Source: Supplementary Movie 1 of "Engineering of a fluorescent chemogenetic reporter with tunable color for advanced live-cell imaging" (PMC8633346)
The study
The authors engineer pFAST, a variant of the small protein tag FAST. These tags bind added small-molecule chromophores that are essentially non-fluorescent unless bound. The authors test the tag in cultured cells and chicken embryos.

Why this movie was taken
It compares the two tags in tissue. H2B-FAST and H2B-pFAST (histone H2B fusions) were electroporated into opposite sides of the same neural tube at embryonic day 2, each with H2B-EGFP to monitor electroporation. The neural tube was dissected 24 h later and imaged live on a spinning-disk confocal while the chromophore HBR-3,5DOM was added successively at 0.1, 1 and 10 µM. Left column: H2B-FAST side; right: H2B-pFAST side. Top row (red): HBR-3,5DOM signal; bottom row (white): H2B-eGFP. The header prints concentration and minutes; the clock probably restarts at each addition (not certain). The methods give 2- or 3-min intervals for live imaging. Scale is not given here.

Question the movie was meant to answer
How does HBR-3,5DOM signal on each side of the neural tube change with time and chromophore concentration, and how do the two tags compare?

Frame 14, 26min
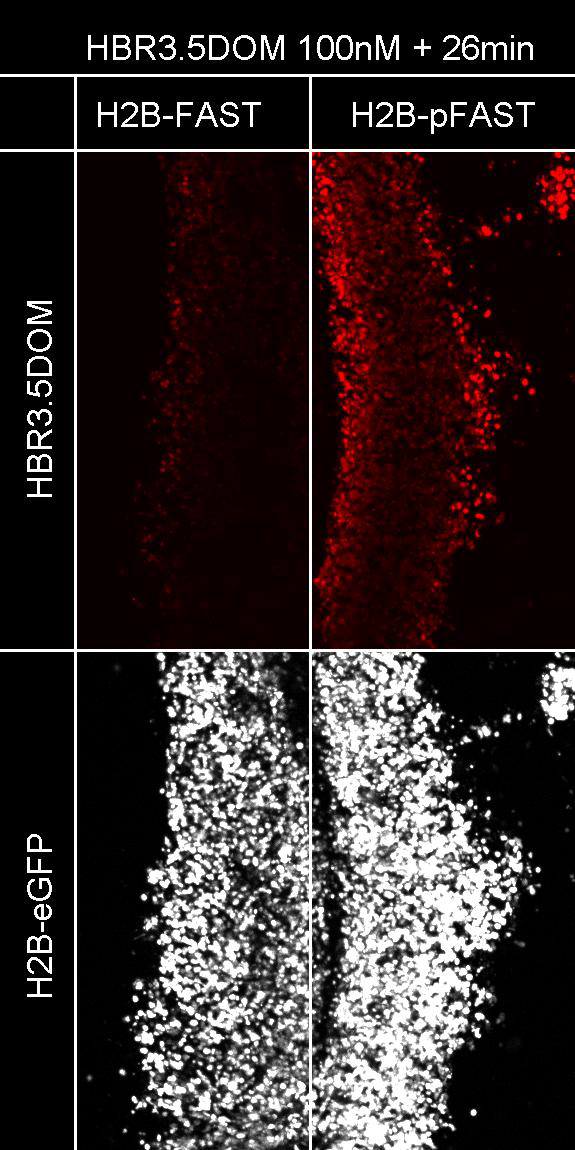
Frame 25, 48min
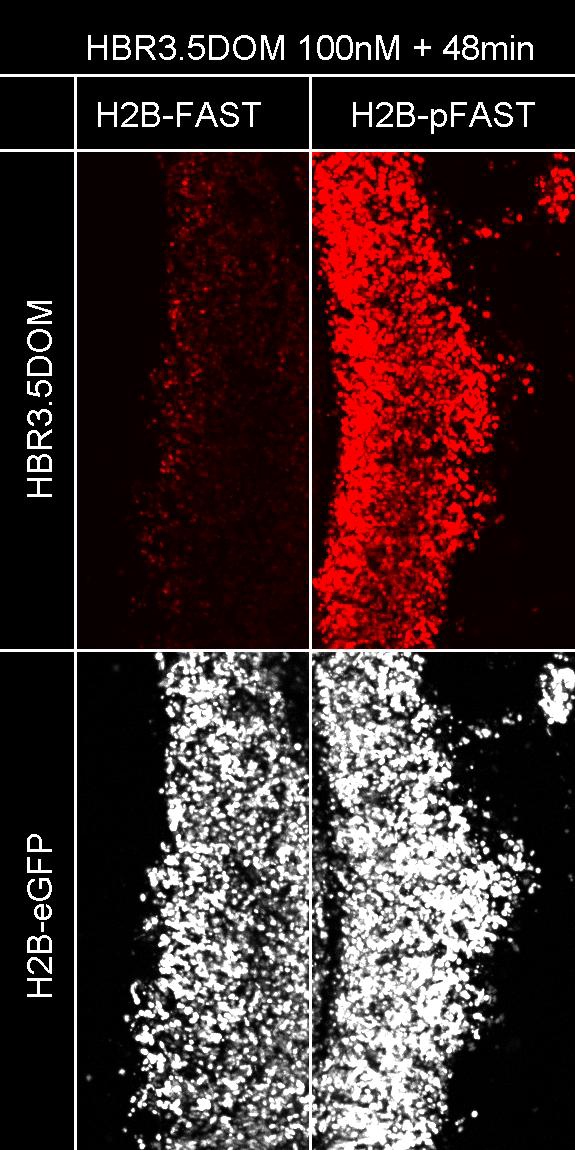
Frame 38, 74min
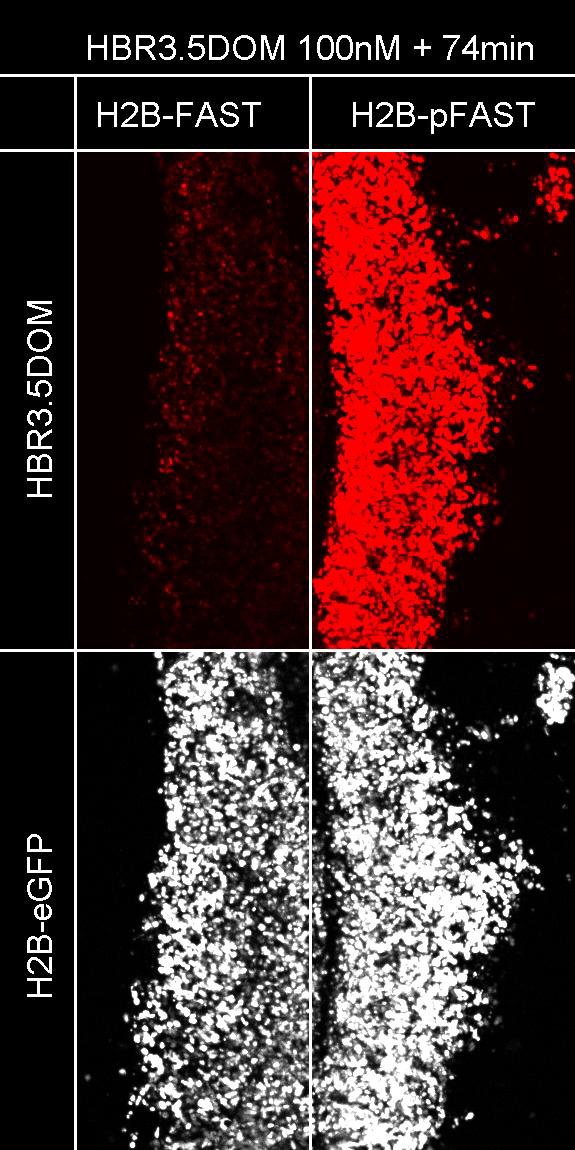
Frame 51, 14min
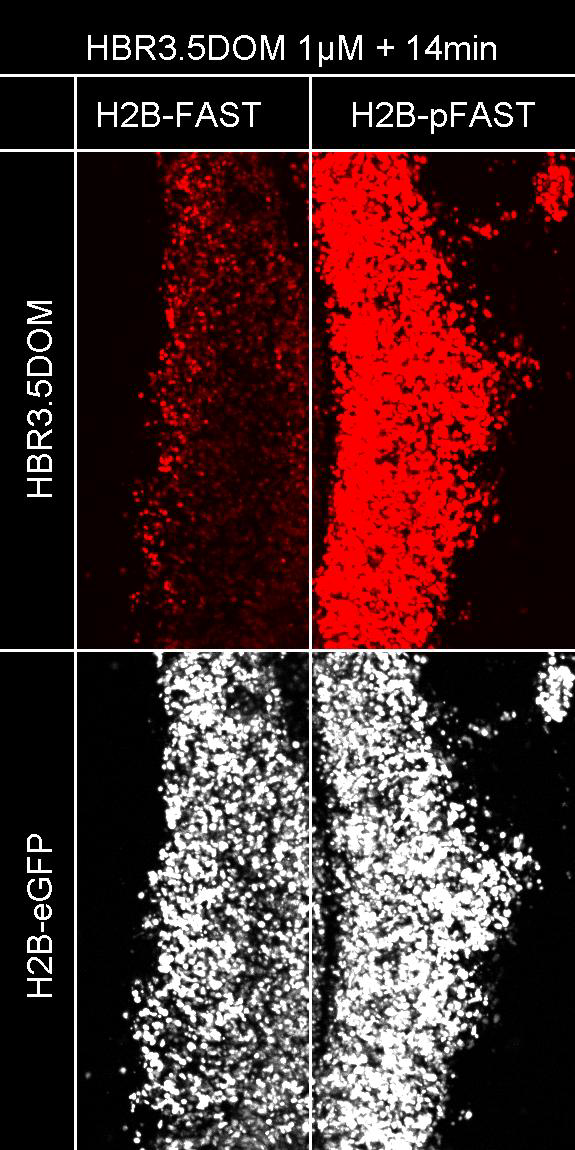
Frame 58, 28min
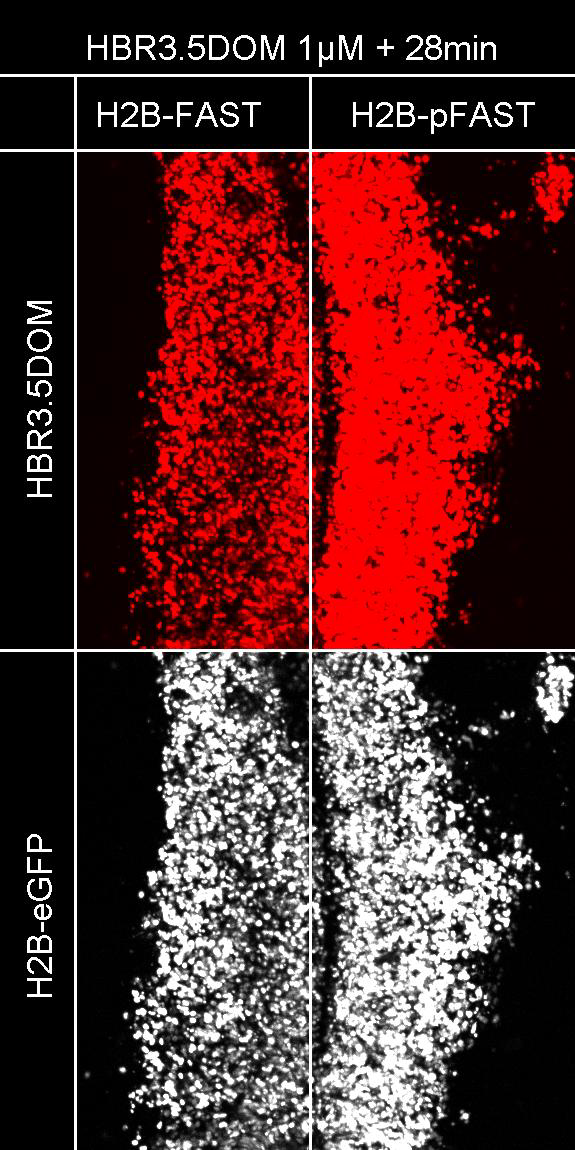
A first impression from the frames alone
A depth gradient persists in the FAST wall after its signal has levelled off. Seen: outer FAST nuclei stay brighter than interior ones from about 64 to 84 min with no further filling, and the gradient largely disappears at 1 µM (by frames 62-65). Established: passive diffusion with reversible binding should eventually flatten the free-dye gradient, whatever the affinity. Inference: a standing gradient needs a lasting loss of dye inside the tissue (a sink such as the pFAST wall, efflux, chemical or light-driven breakdown), extremely slow filling, or higher tag level at the edge. Expression alone would not predict that 1 µM flattens it, although display clipping could do so artificially.

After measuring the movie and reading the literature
Dye gradient in tissue is fading, not fixed
In one chick neural tube, the outside-bright dye pattern that looked fixed at the lowest dose was still weakening, partly because inner nuclei kept slowly brightening and partly because outer nuclei dimmed for a reason the movie cannot settle.

Untested: raw data, a longer wait at 100 nM, FAST alone, lower light and efflux blockers are all out of reach, and the paper's plot of this experiment could not be opened. What follows is one wall of one embryo.

The first reader saw outer nuclei of the H2B-FAST wall stay brighter than inner ones at the end of 100 nM. They do: 1.46 times the mid-wall at frames 33-35 and 1.32 times at 41-43, at matched GFP.

The pattern is not fixed. Total signal is flat because two trends cancel. Interior nuclei keep brightening, 52 of 65 mid-wall and 34 of 47 near the midline, with steady GFP, while 24 of 41 outer nuclei do not. Contrast between outer and mid-wall falls in 11 of 12 row blocks of dim pixels and 9 of 12 of brighter ones. Half to two thirds of that fall, however, comes from outer nuclei dimming rather than mid-wall filling. So slow filling is seen, but does not explain the whole change.

At 1 uM the gradient goes, and then reverses, in pixels with little clipping. That removes clipping as the sole cause and also the idea that the edge carries more tag.

The likeliest cause of the remaining gradient is unfinished, binding-limited filling. The pFAST wall is still loading, and in Movie 7 a dark competitor also acts from the edges inward and faster at higher dose. A simple model with binding and no loss gives 1.45 falling to 1.32 over 64-86 min; loss-only models give constant ratios. But the model that gives a matching decline wrongly makes the midline side poorest, giving it midline access leaves too little gradient, and no version dims the outer nuclei.

That dimming may be caused by light: photoejection is documented for such tags at low dye. One isolated pFAST cluster dims too, a second does not.

A small lasting loss is not excluded. Normalised to 1 uM, the edge remains about 1.35 times the mid-wall at frames 45-47, hardly changed from frames 42-44, and exponential fits level above flat.

The paper reports saturation within tens of minutes and slow passive diffusion; no passage or figure I read describes depth. Dose- and time-dependent penetration limited by binding is established for antibodies. What is left as new is one small-molecule case in embryonic tissue.

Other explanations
1) Light-driven dimming of outer nuclei (bleaching or photoejection) as the main reason contrast falls: about 20 %. For: it accounts for 50-66 % of the outer/mid-wall change; the isolated pFAST cluster also dims, 172.8 to 153.1, f20-44; photoejection at low fluorogen and high light is known for FAST-type tags, FAST photodamage is mentioned in the paper. Against: a second pFAST strip does not dim (147.5 to 160.2); interior nuclei brighten under the same scan; at 1 uM outer pixels are flat (+0.1 and +0.4 %/10 min, CIs include 0). A uniform light loss cannot change ratios.
2) True steady loss of dye inside (efflux, breakdown): about 10 %. For: residual 1.35 after normalisation; levelling fits. Against: loss-only models give constant ratios (1.11 or 1.23 from 38 to 86 min) that persist in part at 1 uM (1.06-1.14), while the data fall and then reverse. Saturable efflux was not modelled and would be removed by 1 uM.
3) pFAST wall as permanent drain: about 3 %. The FAST zone nearest it fills fastest, though direct dye access at the midline could hide a drain. As a temporary sink it belongs to the best explanation.
4) Higher tag level at the edge: about 2 %. At 1 uM outer pixels of equal GFP are dimmer than interior ones.
5) Display clipping: rejected as sole cause of the 1 uM flattening (dim pixels). FAST occupancy compresses contrast at 1 uM but cannot reverse it.

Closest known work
Nearest opened: PMC5643388, a review of the binding-site barrier, with layer-by-layer (shrinking core) filling of spheroids by antibodies. Same: binding slows penetration. Differs: large ligand, cell-surface targets. Left as new: only a small-molecule fluorogen and nuclear tags in one embryonic tissue.
PMC3499177 (opened): antibody tumour penetration about 37, 53 and 93 % at 24 h for 20, 200 and 500 ug; vessel- and periphery-first, dose- and time-dependent. PMC13624302 (opened): photoejection from FAST tags; concerns outer dimming, not depth. PMC5618792 (opened): HBR-3,5DOM introduced, fast exchange in cultured cells, no tissue depth. PMC12831133 (not opened): abstract says soaking intact worms fails at the cuticle. Six searches of titles and abstracts gave no FAST fluorogen depth profile in tissue.

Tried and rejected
Clipping (dim pixels); drift or focus (edge followed per frame, GFP stable); constant against per-zone baseline (both decline); expression at the edge; gradient 'standing' judged from the flat panel mean (opposite trends cancel). First model run used pFAST Kd 0.01 uM, six times too tight; replaced by a check. Wash-only tissue in Movie 7 is not perfectly flat: right-edge bin falls 165 to 154 over 98 min against 163 to 159 mid-wall. First script failed on import.

